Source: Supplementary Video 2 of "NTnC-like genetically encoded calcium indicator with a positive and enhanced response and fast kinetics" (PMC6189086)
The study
The authors engineer YTnC, a green calcium sensor made by inserting a troponin C calcium-binding domain into the yellow fluorescent protein EYFP, and test it as purified protein, in cultured cells and in the mouse brain against other sensors.

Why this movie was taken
It is part of the tests of whether YTnC can be used with a head-mounted miniature microscope (nVista HD). A C57BL/6 mouse received viral particles carrying YTnC under the CAG promoter and had a lens probe (GLP 0561) implanted in the hippocampus. It was filmed under anaesthesia. The legend gives the area as the dentate gyrus (the main text mentions both CA1 and dentate gyrus for this video). Single grey-scale panel showing relative change in fluorescence (ΔF/F), so brighter means a rise in YTnC signal, which reports higher calcium. Stated frame rate 20 Hz; many file frames are repeats, so the real time per file frame is unsure. No clock is printed. Scale bar 50 µm.

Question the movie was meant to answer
Can calcium activity of hippocampal neurons be seen with this sensor and microscope, and if so, where and when does the signal change?

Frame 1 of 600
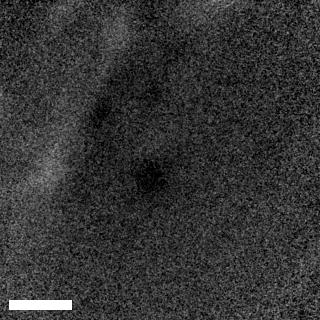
The tissue is hippocampus of an anaesthetised mouse, seen through an implanted lens, where neurons infected by the virus make YTnC from the CAG promoter. That promoter works in many cell types, so glia could carry the sensor too. In hippocampal neurons generally, synaptic input drives spikes, the spikes open voltage-gated calcium channels, and calcium rises within milliseconds, then is cleared more slowly by pumps and buffers. When calcium binds YTnC's troponin C domain, the domain changes shape and the attached EYFP fluoresces more. Dentate granule cells fire sparsely and anaesthesia usually lowers firing further, so isolated transients in a few cells would be expected. The experiment asks whether a head-mounted microscope can pick them out.

At this moment the network looks mostly quiet: no soma stands out sharply above the noise. Calcium signal is modestly raised in a diffuse band along one side, with a brighter patch that is probably out-of-focus cells or neuropil, though tissue movement or uneven baseline could produce it. A patch roughly 20 µm across near the centre, and a smaller one beside the band, sit below baseline. Because ΔF/F compares each place with its own reference, these may be cells that are more active at other times; a blood vessel's shadow alone should largely cancel out.

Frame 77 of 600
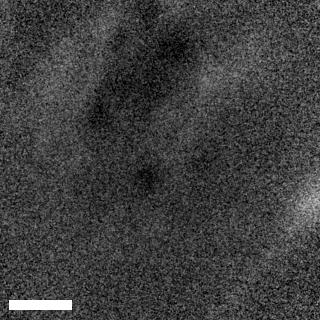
Different parts of the hippocampal tissue now raise calcium one after another, which fits separate cells or groups firing rather than one synchronous network event. The band of raised signal seen at the start fades. A soma-sized patch on one side of the dark zone then switches on together with a straight, narrow streak leading from it toward the central dark patch, as expected of a blurred soma and its dendrite. A few frames later a second streak lights along the opposite side of the zone, followed by another patch beyond it. The second streak fades and returns once in the same place, now with a small patch on the first side, so it is probably a dendrite or bundle of processes reactivated by input; a vessel wall shifting with pulse or breathing could also produce such a line.

The clearest event is the latest: a patch at the edge of the field, below baseline shortly before, brightens strongly in two quick steps, with a faint tail trailing from it. Its abrupt, local rise suggests bursts of spikes opening calcium channels, probably in a blurred soma and process. The central dark patch has stayed low throughout, so nothing yet supports the idea that it is an intermittently active cell.

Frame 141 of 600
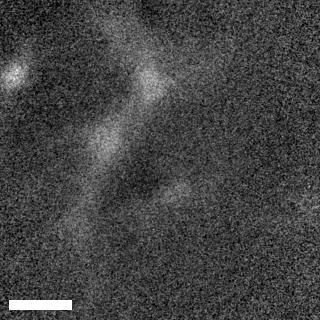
Separate cells now raise calcium in turn, and then a much larger connected group joins in. The patch at the field's edge fades, takes on a second load part-way, then fades again, while two inner patches rise and weaken one after the other. On the opposite edge, a compact cell about 20 µm across brightens, dips, then returns stronger. This is probably a neuronal soma, slightly blurred, firing two bursts, with pumps and buffers clearing calcium between them. With its second burst, a thin spindle of signal appears across the central dark patch within about three frames and removes most of its deficit, without lifting it clearly above its surroundings. A slim cell or dendrite overlapping that patch in depth could do this.

Last, two soma-sized patches and the bands joining them light up together, forming a bent track well over 100 µm long, with a smaller patch beside the central one. Shared input driving neighbouring neurons and their dendrites could do this; a glial calcium rise or a shift in focus around a vessel is also possible. The compact soma holds its position, arguing against the whole tissue sliding sideways. The upper patch rises inside the formerly dark zone, supporting the idea that below-baseline areas there hold intermittently active cells.

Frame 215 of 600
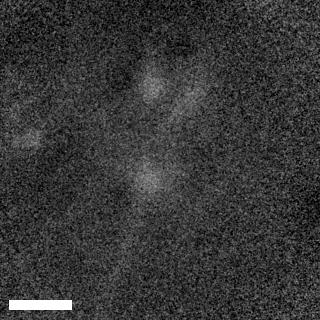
The connected track breaks up into cells with their own timing, which argues for separate neurons over a single vessel or focus shift. Within the lower soma-sized patch a sharp, two-poled cell switches on off-centre in the broader glow, so two cells probably overlap in depth there. It lies where the smaller below-baseline patch sat at the start, so that dark spot too held an intermittently active cell. At almost the same moment a smaller cell further along the upper band also lights up, while the upper patch dips. The upper patch then rises again to a compact peak as the lower one fades, suggesting a second spike burst in one soma while calcium is pumped out and buffered in the other. The compact edge soma also decays, in place.

Most tellingly, the central patch now raises its calcium above its surroundings in two steps, as a round soma, so it probably does hold an intermittently active cell. A faint line runs from below it, perhaps its process. A small cell near the edge and a short streak beside the upper soma also rise weakly. Earlier, a long faint curve briefly crosses the tissue beside the central patch, perhaps a dendrite, fibre or vessel edge. Glial signals remain possible, since CAG is not neuron-specific.

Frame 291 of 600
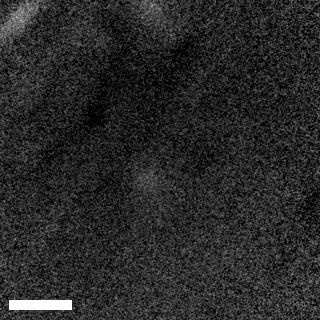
The central cell fires again, strengthening the case that it is an intermittently active neuron. Its calcium falls only part-way, then climbs in two steps to a stronger, longer peak than before, and drains to a faint residue as pumps and buffers presumably outpace entry. It stays in place throughout, and the faint line below it is visible during the rise and peak, fitting a process of the same cell.

Around that peak, two cells further up brighten. One trails a straight process that runs past the central cell for over 100 µm, so it is probably a neuron with its dendrite. A long oblique band also joins the other to the small edge cell that rose weakly before, which now brightens too, perhaps through a dendrite or shared input. These fade first, while a straight streak in the far corner brightens, weakens and recovers.

The last bright patch, at the field's upper edge, lies slightly beyond the earlier one, with dark bands deepening nearby. It may be another cell, but local tissue or vessel movement could also cause this pairing. The formerly active upper soma is now silent.

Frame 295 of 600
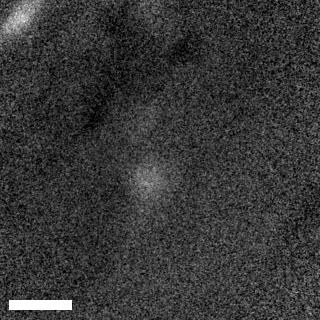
The central cell fires again before its last calcium load has fully cleared. Its faint residue holds nearly level, then jumps within about one frame to a clear, soma-sized peak in the same place. Such a fast step on a leftover signal fits a new spike burst opening calcium channels, with fresh entry adding to calcium that pumps and buffers had not yet removed. The background lifts slightly too, but far less than the cell. At the same moment a weaker, diffuse patch appears just above it, perhaps a deeper neighbour or a dendrite sharing its input; one frame cannot settle which.

The corner streak instead climbs steadily and concentrates into a spindle-shaped core, so it may be an elongated soma or thick proximal process rather than the thin dendrite or fibre bundle its shape first suggested.

The upper-edge patch fades while the dark bands nearby largely persist, which weakens the idea that one local movement produced both.

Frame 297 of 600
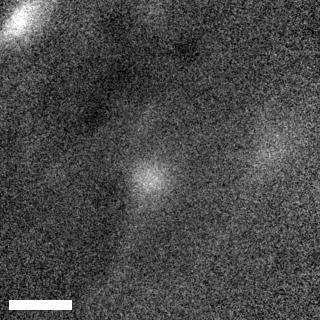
Several separated cells now load calcium over the same few frames, which suggests shared excitatory input or a brief rise in network drive. The central cell keeps climbing in place, so the earlier note called its peak too soon: entry still outpaces clearance, as expected if spikes continue or YTnC is still binding calcium. The faint line below it strengthens and runs away from the soma, further support for a process of that cell.

The spindle-shaped corner cell gains most, and its core widens, fitting a soma or thick process better than a thin dendrite. About 100 µm from the central cell, a new diffuse, oblique patch emerges and grows, probably a deeper soma with its dendrites or active neuropil. The background also lifts, so part of this rise may be scattered light or a baseline change, though the local peaks exceed it.

The patch above the central cell takes on a streak-like shape and then levels off while that soma still rises: either a separate neighbour or a dendrite that received a smaller load.

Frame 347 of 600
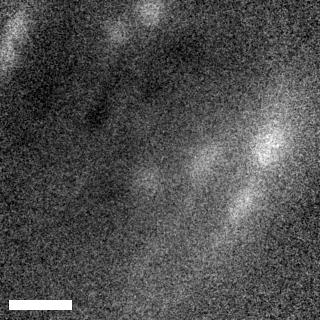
Calcium activity passes from the central and corner cells to a neuron across the field, then to its neighbours. The diffuse patch there weakens by about half, then jumps to a bright, compact soma with a straight process running well over 100 µm. That supports the earlier guess of a soma with a dendrite: the first, weak rise was perhaps a small burst or neuropil input, and the second a stronger spike burst. The soma then stays bright in place.

The central cell holds its peak, then decays slowly to about half its load or less, probably as pumps and buffers catch up once spiking slows. Its process fades almost completely in that time. Before this, the patch about 50 µm above it lights up again by itself, which favours a separate small cell. Two upper cells rise and partly fade on different schedules, so they are probably separate neurons, and thin processes well over 100 µm long lead away from their area, probably their dendrites.

Last, two more patches appear beside the bright soma, one along its process, as a broad glow lifts around them. They are probably neighbours sharing input, though the one on the process could be dendrite. At the corner, signal now extends along the edge, probably from another cell, although local movement remains possible.

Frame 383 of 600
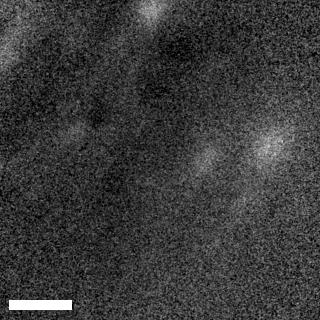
The group of co-active neurons peaks and then clears its calcium, with each compartment recovering at its own pace. The bright soma takes on one more load as its inner neighbour nears its maximum, then both decline gradually in place, as expected if spiking slows and pumps and buffers overtake entry. Unbinding of calcium from YTnC may also slow the visible decay; its half-time is about 0.8 s in purified protein (PMC10626279). Both cells are still raised at the end.

The patch along the process first joins the soma in one continuous streak, then loses about two thirds of its signal, while the soma loses about half. That favours dendrite over the separate neighbour suggested earlier: thin processes generally clear calcium faster because they have more membrane per volume. A fainter streak runs roughly parallel below the inner cell, perhaps its own dendrite, and the broad glow fades with both, fitting shared neuropil activity or scattered light.

Elsewhere, the central cell's residue disappears. The corner and upper-edge cells both brighten again within about two frames of the bright soma's last load, so they may share a brief input; the corner then drains, while the upper-edge cell stays raised much longer, with a thin process leading away from it. A weak new patch emerges last beside a dark zone, possibly another cell beginning to respond.

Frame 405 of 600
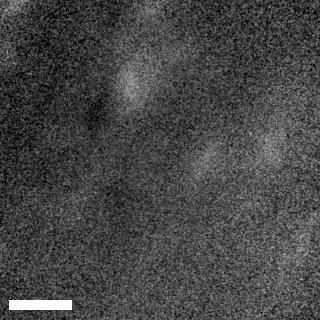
Calcium activity now shifts to two cells in the upper tissue, one after the other. The first switches on quickly inside a zone that was below baseline, again fitting an intermittently active neuron. A faint curved band then extends from it toward the site of the second cell, and both band and cell weaken. The second cell begins as a weak glow and within a few frames becomes a bright soma-sized patch, probably as a spike burst opens its calcium channels, while the first sinks into a diffuse haze. The band could be a dendrite, or neuropil carrying shared input; the order alone does not show that one cell excites the other.

The inner neighbour dips, fires again as the larger bright soma keeps draining, then weakens. This divergence supports two separate neurons. The upper-edge cell finally clears most of its calcium. The weak patch I suggested was starting to respond simply fades, and the dark spot beside the second cell remains low.

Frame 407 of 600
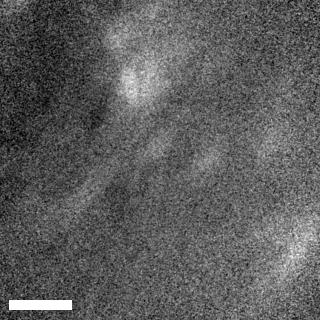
Several cells and processes raise calcium almost together, suggesting a brief shared excitatory drive rather than the sequential activity just before. The second upper cell climbs further within one frame, and a broader, dimmer glow appears about 20 µm to its inner side. The glow lies where the upper soma fired much earlier, so this is probably that neuron responding again, overlapped by the sharper one, whose focus stays in place. In the same frame an elongated cell or thick process near the opposite edge brightens strongly, and a straight band some 60 µm long appears together with a small patch near the field's centre. Band and patch lie roughly in line, so they could be dendrite and soma of one neuron, although a bundle of processes or a vessel edge remains possible.

A further patch beside the upper cell starts weakly and sharpens one frame later, so recruitment is not perfectly synchronous. The background lifts too, probably from neuropil, scattered light or a baseline shift. Yet the inner neighbour and the larger bright soma gain no more than the background does, so a uniform brightness change cannot explain the stronger local rises.

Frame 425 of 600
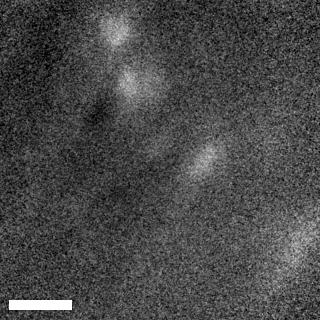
The shared rise now breaks up into cells following their own time courses, so any common drive was brief and later firing was set locally. The patch beside the second upper cell gains calcium steadily and condenses into a compact soma about 20 µm across, still raised at the end. The inner neighbour, nearly flat before, instead jumps within a few frames to a bright, obliquely elongated peak, then starts to decline. This probably reflects a new spike burst, with the larger soma beyond it silent.

The straight band fades away first while the small patch in line with it lingers faintly. That fits a dendrite clearing calcium faster than its soma, though two separate structures could do the same. The second upper cell and the broader glow beside it hold, then weaken together; the glow briefly shows its own focus, favouring an overlapping neighbour. The elongated edge cell stays high, then drains. The background also falls at the end, so part of this final dimming may be baseline.

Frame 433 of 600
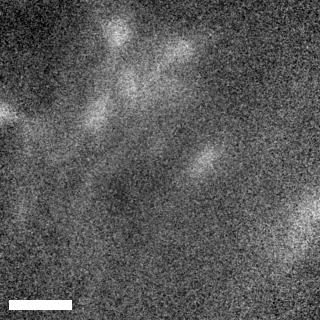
A new set of cells is recruited within a few frames of each other while earlier ones clear their calcium, so this is closer to a brief shared event with small offsets than to activity handed on step by step. A cell at the tissue edge starts faintly and then rises strongly. As it does, a streak beyond the second upper cell thickens into a soma-sized patch with a tail, probably a dendrite and soma of one neuron. It lies where the first of the two upper cells fired, so that neuron is probably active again.

The dark spot beside the second upper cell begins to fill one frame or so later and brightens into an elongated cell. That revises my note that it stays low. It sits where the sharp, two-poled cell fired inside the lower patch much earlier, so this is probably the same intermittently active neuron. The second upper cell and its overlapping neighbour change little, and the inner neighbour holds its load. The compact upper soma stays raised in place, arguing against bulk tissue movement.

A diffuse haze and faint streaks also rise below the newly active cells, probably neuropil or scattered light. The elongated edge cell stays level, while signal climbs strongly about 40 µm further along the edge, where the edge patch fired near the start, suggesting that adjoining cell is active again; local movement remains possible.

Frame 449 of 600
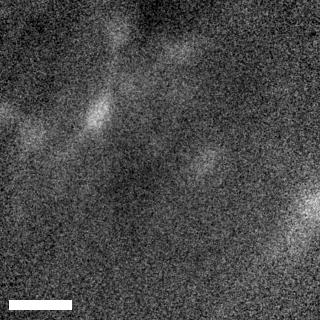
Activity narrows to one dominant neuron while most of the recently recruited cells clear their calcium. The elongated cell that emerged from the former dark spot keeps loading calcium in place, adds a second step, peaks as a sharp soma about 20 µm long, and has then begun to decline. This fits two closely spaced spike bursts in an intermittently active cell. A faint process trails from its outer end, and a thinner line reaches from the other toward the compact upper soma. These are probably its dendrites, though the second could belong to the upper soma, and neither proves a connection.

The second upper cell sinks into the haze first; the compact soma, the tailed cell and the inner neighbour drain more gradually, presumably as spiking stops and pumps take over. The background falls too, exaggerating their decline.

Along the opposite edge, signal briefly lengthens into a straight band, then retreats to a brighter end, fitting a process that clears faster than its soma; vessel movement remains possible. Beside the fading edge cell, the small cell that once fired with the oblique band rises again to a modest peak and then weakens, so it outlasts its neighbour without adding a lasting load.

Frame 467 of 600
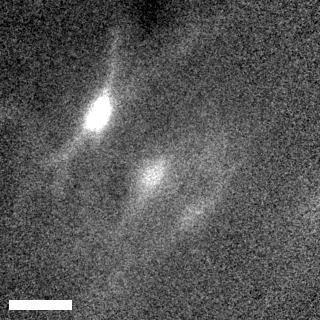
The elongated neuron ends its decline with a new burst that fills both soma and processes with calcium. Its signal jumps within about three frames and then stays high; saturation hides the soma's further course, but its unsaturated processes keep brightening for some frames more, suggesting sustained or repeated spiking. A process of roughly 40 to 50 µm now stands out from each pole, the outer one apparently forking. The inner one stays sharp as the compact upper soma fades, so it probably belongs to this cell. The two-poled shape would suit an interneuron, but shape alone cannot identify it.

Within a frame or two of that jump, a slim spindle with a straight tail at each end appears at the central site. It matches the thin signal that once filled the central dark patch and not the round central soma, so it is probably a second cell, or a dendrite, overlapping in depth. It wavers at a low level. Then the round soma itself jumps steeply, with its process reappearing below, so the weak rise need not be a few first spikes of that cell. Shortly before the second jump, an elongated cell or dendrite about 45 µm away brightens, then weakens slightly. Meanwhile the inner neighbour, the edge cells and the band along the opposite edge drain, so activity moves to other cells.

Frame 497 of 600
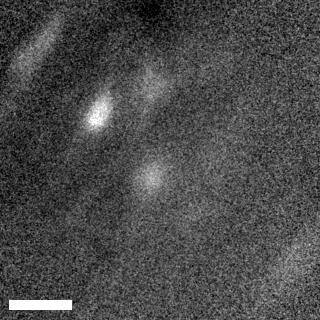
The elongated neuron now clears its calcium while activity passes to other cells. Both processes fade steadily from early in the interval and are nearly lost by the end, whereas the soma still glows in place, only now leaving saturation. Its early decline was hidden by saturation, so the order is not proven, but it fits thin processes extruding calcium faster because they have more membrane per volume. The central cell dims slowly, with a small rebrightening part-way, so it probably keeps firing a little. The elongated neighbour 45 µm away shows no matching rebound and drains on, which favours a separate time course.

A small patch near the upper edge rises briefly and decays; it lies where the tailed upper neuron fired. Next, a broad band strengthens at one corner, and a few frames later a band about 55 µm long switches on at the opposite corner; both then weaken. The staggered timing and stationary somata argue against bulk movement, though these may be blurred cells, dendrite bundles or local vessel motion. Last, a soma-sized patch with a faint tail appears beside the elongated neuron. It sits where the upper soma fired twice in the first half of the recording and where the overlapping glow appeared, so that neuron is probably firing again.

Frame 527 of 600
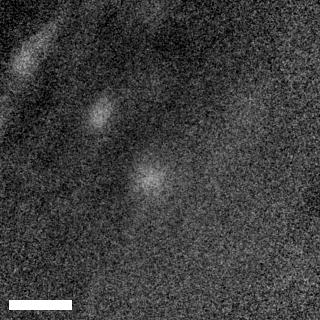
Most active cells now clear their calcium, but several add a fresh load first. The elongated neuron declines smoothly in place with no new jump, so its spiking has probably stopped and pumps and buffers are emptying the soma after its processes. The central cell instead rebrightens and holds before draining, with its process faintly visible during the rise, supporting my guess of continued firing.

The 55 µm corner band also rises again, strongest at one rounded end. That end stays bright longest, favouring a soma with a process that clears faster; local vessel movement is less likely but not excluded. Around the same time, and slightly before the central cell, a diffuse soma-sized patch about 95 µm from that cell brightens with an oblique band of up to 100 µm leading from it, then soon fades. This is probably a deeper neuron with its dendrite, or neuropil. The background lifts and falls too, contributing to both changes.

The upper soma beside the elongated neuron decays after its brief response. At the upper edge, the dark zone weakens and a modest patch appears last, together with a thin, gently bent process running well over 100 µm from it. It lies where the upper-edge cell fired before, so this is probably a small burst of that neuron.

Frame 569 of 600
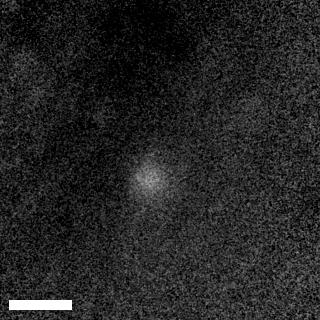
The central cell fires one more strong burst while the tissue around it empties of calcium. Its previous load first drains to a modest residue, then it jumps to a bright peak in place. Its process reappears below, so fresh spikes probably reopened calcium channels in soma and dendrite. The soma stays high, then dims after the process has largely faded, again fitting faster clearance in thin compartments.

With that jump, the soma-sized patch about 95 µm away rises again to a clear peak and then fades back. It is the patch that headed the oblique band, so a deeper cell is more likely than scattered light alone, and it may receive shared input. The background lifts too, so baseline or scattered light contributes, but the elongated neuron does not rebound beyond it. It drains almost to baseline, which supports the view that it has stopped firing and argues against a common drive to all cells.

The corner band also fades, giving way to weak, diffuse patches nearby, perhaps other cells or local movement. At the upper edge, the dark zone deepens again and the faint patch vanishes, so that patch was not the start of a sustained response.

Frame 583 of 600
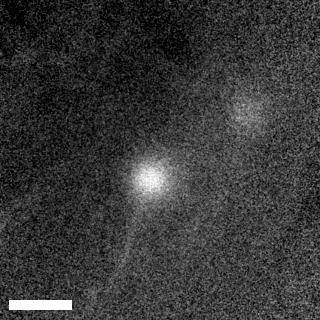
The central cell fires another strong burst on top of calcium left from the last one, and a partner cell responds with it again. Its soma first holds, then jumps within about two frames, climbs for several more and levels off near the display's limit. This fits repeated spikes adding calcium faster than pumps and buffers remove it.

Its process fills too, now traceable as a gently curved line for about 60 µm, so this is probably a dendrite invaded by spikes or receiving strong input. At this frame rate neither soma nor process can be said to rise first.

The patch about 95 µm away had faded, then begins to rise in the same frame as this jump and stays up. Its repeated, soma-sized glow favours a deeper cell over neuropil. It has now risen near three of the central cell's rises, slightly ahead of the first and together with the last two, which suggests shared input without proving a direct connection. The background lifts as well, but much less than either cell.

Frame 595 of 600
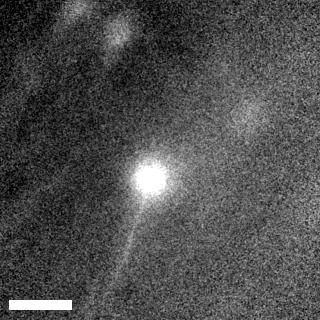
The central cell reaches its largest calcium load yet, and its earlier levelling-off was a pause. Soma and process hold nearly steady for some frames, then within a few frames both brighten strongly and the soma saturates the display. A fresh spike burst on uncleared calcium would do this. Soma and process rising together fits spikes spreading back into a dendrite, though strong dendritic input is also possible.

The cell about 95 µm away takes on no comparable new load as the central cell climbs, and only drains slightly against its surroundings, so the shared input I proposed does not drive every burst.

In the dark upper zone, a soma about 20 µm across switches on quickly and stays raised, with a process running roughly parallel to the central cell's. It lies where the compact upper soma fired earlier, so this is probably the same neuron. Parallel dendrites are typical of hippocampal principal cells, so both may be of that type. In the last few frames a second patch about 35 µm further out switches on, and the field-edge cell that fired near the start begins to rise again, both at about the time of the central burst. The background also lifts, but less than these cells.

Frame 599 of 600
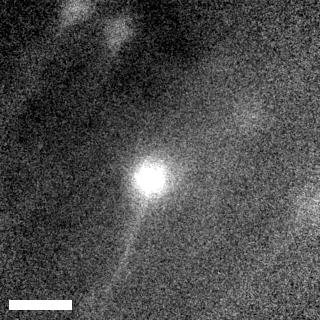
The central cell still holds its large calcium load, and its process stays bright as well, with no fading clear enough to separate from noise. The soma stays saturated in place, which hides whether it is still firing or already slowly declining.

The two upper cells diverge. The inner soma and its process weaken, while the outer one keeps its level and shows a short tail in the same direction, supporting separate neurons with parallel dendrites. The cell about 95 µm from the central one now fades more clearly, further evidence that the two do not share every burst.

The cell at the field's edge, about 130 µm from the central cell, keeps gaining calcium, with a faint oblique process. It occupies the place of the edge patch that fired near the start and again around the middle of the recording's active phase, and its process runs in the same direction as then, so this is probably one neuron responding repeatedly. The dark upper zone persists, so uneven baseline could still contribute, although the steady central soma argues against bulk movement.

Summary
Hippocampal cells in the anaesthetised mouse raise calcium in separate, often staggered episodes. In neurons generally, spikes open calcium channels, the calcium brightens YTnC, and pumps and buffers clear it. I use frame numbers because no clock is printed; no neighbouring frames are identical, so if each is one 20 Hz exposure the whole movie lasts 30 s.

The tissue begins nearly quiet (frame 1), with two soma-sized spots below baseline. Patches and streaks then brighten in turn and a connected group joins (from about 140). Both dark spots prove to hold active cells: a two-poled elongated neuron first fires at about 156, and the round central cell at about 190, then repeatedly (by 291, around 295). A group across the field peaks by 383. Several cells rise almost together at 405 to 407, and again around 430. The elongated neuron dominates around 449 to 467, processes included, is still bright at 497 and nearly returns to baseline by 569. The central cell, active again by 467, bursts repeatedly from about 545 and reaches its largest load by 595 to 599. Its soma saturates the display and a long process is visible, while two upper cells and an edge cell are also active. Several late responses come from sites that fired earlier, so the same neurons probably take part repeatedly.

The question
Partly to clearly. Local calcium-dependent signals can be seen with this sensor and microscope, most convincingly in the central cell (dark at 1, rising at 295, dimmer but clear at 497, saturated with a process at 599) and in the elongated cell (dark at 1, bright at 165, dark at 295, bright at 497). Both rise and fall in place, which argues against bulk movement, and many cells carry thin processes running in one direction, as expected of neurons in an ordered layer. Signals appear at different sites and times. Apparent shared rises, as near 140, 296, 343, 406 and 430, come with background lifts, and local onsets elsewhere cluster little more than chance would give. Overlap in depth is a limit: the central site holds a round soma and, at about 123 and 452, a slim spindle that is probably another cell. Diffuse bands and weak patches remain ambiguous between deep cells, neuropil, glia, vessels and baseline shifts. The movie cannot prove neuronal identity, count spikes, give real kinetics or distinguish CA1 from dentate gyrus. The bright somata look 20 to 25 µm wide, larger than the roughly 10 µm of dentate granule cells (PMC5507494), so they are blurred or of another type.

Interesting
First, the central cell's late bursts build on uncleared calcium and reach the largest loads. This could mean longer spike trains, slow clearance or slow sensor unbinding; YTnC releases calcium with a half-time near 0.8 s in purified protein (PMC10626279), a large share of the roughly 1.3 s half-decay of the elongated soma if frames are 50 ms apart. The build-up is fairly certain, though saturation hides its top; its cause is not. Simultaneous electrical recording with unsaturated raw fluorescence would separate these.

Second, processes lose their signal faster than their somata. From 516 to 540 the central process loses over nine tenths and its soma about half; from 498 to 518 the elongated cell's processes lose about two thirds or more and its soma about a third. Thin dendrites may extrude calcium faster, but background subtraction and overlying haze can distort weak signals. I am fairly sure of the order and unsure of the cause. Two-photon imaging and blocking calcium pumps could test it.

Third, a patch about 95 µm from the central cell rose near three of its rises: about four frames ahead at 497, and together at 545 and 575. It gained no comparable load with the last one at 593 and stayed out of most earlier bursts. It may be a deeper neuron sharing some input. Confidence is low, because a few pairings among many bursts could be chance or baseline. Longer recordings with shuffled-time correlations, then paired recording or optogenetic stimulation, could test for coupling.

